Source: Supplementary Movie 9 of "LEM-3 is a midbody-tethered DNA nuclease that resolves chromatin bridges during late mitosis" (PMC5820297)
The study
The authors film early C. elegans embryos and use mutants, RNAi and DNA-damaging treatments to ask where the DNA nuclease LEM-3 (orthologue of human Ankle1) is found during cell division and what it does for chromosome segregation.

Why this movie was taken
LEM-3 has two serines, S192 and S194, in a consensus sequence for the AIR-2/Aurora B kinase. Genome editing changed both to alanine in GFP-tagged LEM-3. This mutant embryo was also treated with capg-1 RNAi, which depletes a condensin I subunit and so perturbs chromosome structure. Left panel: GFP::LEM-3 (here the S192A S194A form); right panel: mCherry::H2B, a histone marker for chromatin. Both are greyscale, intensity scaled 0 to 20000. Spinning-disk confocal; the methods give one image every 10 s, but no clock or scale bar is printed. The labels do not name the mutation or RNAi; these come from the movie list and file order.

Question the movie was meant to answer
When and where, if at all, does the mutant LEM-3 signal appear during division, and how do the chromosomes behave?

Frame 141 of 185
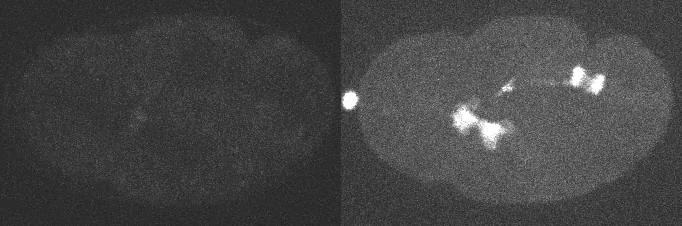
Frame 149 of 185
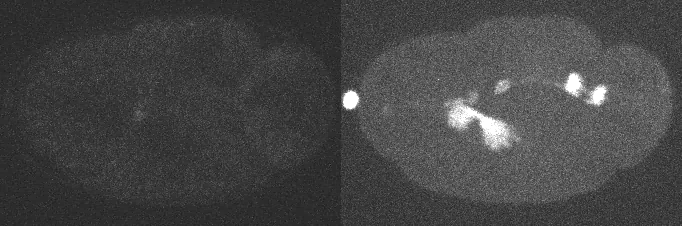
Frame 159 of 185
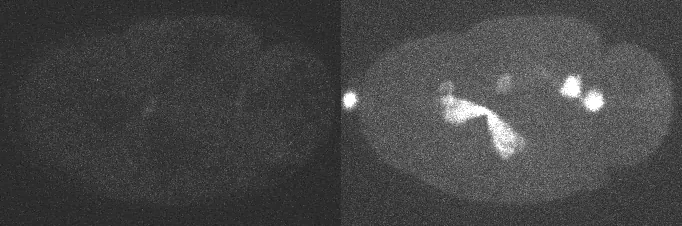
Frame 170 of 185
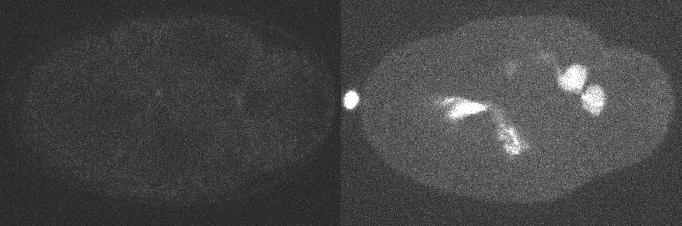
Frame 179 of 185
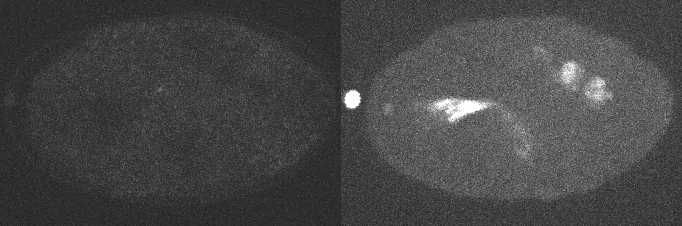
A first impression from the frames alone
The first-division thread goes slack and the remnant is drawn toward P1's anterior daughter, ending as ring-like bodies. Frames: the thread is nearly straight at 141-142, arches by 153-158, and by 183-185 the remnant lies much closer to P1's anterior nucleus as one or two pale, ring-like patches touching a point on that nucleus. A tether under tension should straighten, not buckle. Inference: the DNA end is free or released on the AB side and is being reeled in, or it is carried with material taken up by this cell; the rings suggest envelope assembly and a micronucleus or nuclear bud. Known: the anterior P1 daughter (EMS) normally takes up the first midbody remnant, so DNA caught in it could follow.

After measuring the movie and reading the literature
Broken DNA bridge bends, then nears daughter nucleus
In one worm embryo with defective chromosome packing, DNA left over from the first division hangs on a thread that bends into an arch beside the next cell's new nucleus, and it ends as pale patches close to that nucleus, as in the early formation of a micronucleus (a small extra nucleus).

First, what could not be tested: these are single-plane films with no membrane, lamin or tubulin marker. Depth, which cell holds the DNA, whether it has an envelope, and what moves it all remain open.

Condensin I depletion leaves DNA stretched between the first two daughters. When they divide again, a blob of it sits between them. The first reader saw its thread to P1's anterior daughter nucleus go slack and the blob end near that nucleus as rings.

The arch is real in this embryo. The thread bows from about straight at 141 to 16 px by 168-172. Its traced length stays near 70 px while the chord falls from 71 to 64, so it bends more than it shortens, though nuclear growth may hide a few pixels. The larger drop, to 45 px, comes at 174-185, across a dim spell and a loss of focus at 178-181. Focus is back by 183 and the blob is still close. The 'rings' are weak, and one is the old thread crest.

Counting other films, an arched thread is seen in 2 of the 3 embryos with a P1-side remnant: this one and Movie 10. Late approach is seen in 2 of the 2 that were followed past P1 telophase: this one and Movie 4, an irradiated lem-3; brc-1 embryo. In Movie 4 no thread is visible, so approach does not need a visible tether there. The untreated control, Movie 8, has no remnant. Movies 3 and 5 end too early.

A free AB end is likely, not shown. The dots toward AB fade to threshold by 132, but a tail still points that way at 139-145, and the AB fragment parts only after about 153, when the arch has begun. The midbody as carrier looks weak, because the GFP spot does not obviously stay with the DNA, but that signal is faint. Bending round the anterior spindle pole is a guess: thread and dark GFP zone rise together, yet their gap varies from 24 to 8 px.

The paper's Fig. 5e shows the remnant up to about frame 148 as a bridge, and Fig. 3g marks bodies like that of Movie 4 as micronuclei. Bridges giving micronuclei or buds are known in human cells. So the fate is ordinary, and only the bending of the thread seems undescribed in what I read. A z-stack with tubulin and lamin markers would decide it.

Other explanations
1. Reeling in or recoil of the thread (about 15%): for, path falls from about 70 to 45 px after 173. Against, path is near constant during the arch, and Movie 4 approaches without a visible thread. Not excluded at 174-185; nuclear growth also takes up some length earlier.
2. Rotation or focal shift with little 3D change (about 15%): for, dim remnant from 174 and defocus at 178-181. Against, focus is back at 183 with distance still 45-47 px, and Movie 4 repeats the approach (Movie 4 also changes focus, e.g. 162 and 180). Cannot be excluded without z.
3. Carried with the engulfed first midbody remnant (about 6%): uptake of the P0 midbody by a daughter is known. A GFP spot lies by the remnant at 123-126, but the leading peaks are at x=155 and 148 at 129 and 132 while the remnant is at about 165-172. The spots are only 4-7 SD and may not be one object, so this is weak evidence against.
4. Taut strand from remnant to an AB daughter (about 4%): none seen after about 145, though one out of plane or below detection would be missed; possible earlier, see the tail at 139-145.

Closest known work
PMC5820297 (source, opened; nearest): the remnant stage is drawn in Fig. 5e, and micronuclei beside P1-lineage nuclei in Fig. 3g. Left as new: the bending of the thread and the late fate in the capg-1 RNAi S192A S194A embryo.
PMC2851613 (passages opened): HeLa; 37% (78/212) of new micronuclei arise from anaphase bridges, and nuclear buds also form. Same fate; different cells; no arching tether in the passages read.
PMC5087666 (passages opened): a daughter cell internalises the P0 midbody; no DNA cargo in the passages read.
PMC11975286 (one keyword passage): says ruptured bridges give micronuclei.
PMC8505897, PMC8160109: abstracts only, not opened.

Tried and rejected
Reeling in during 141-173: not supported, path near constant. Splices: none. Focus as sole cause: disfavoured, not excluded. Two separate remnant bodies: revised, one is the former thread crest.
Measurements against my own reading: (a) the dark GFP zone and thread both rise, but the gap goes 16 px at 141, 24 at 157, 15 at 169, 8 at 177, and the zone was found elsewhere (216,58) at 133 and moved to y=35 at 173 then back to 42, so 'wraps round the pole' is loose; (b) the AB fragment parts from the remnant only after about 153, later than the arch begins; (c) nuclear growth takes up some thread; (d) Movie 4 has no thread, so it supports approach but not arching; (e) Movie 10 shows almost no approach before it ends.
Literature searches found no arching tether, but cover titles and abstracts only.

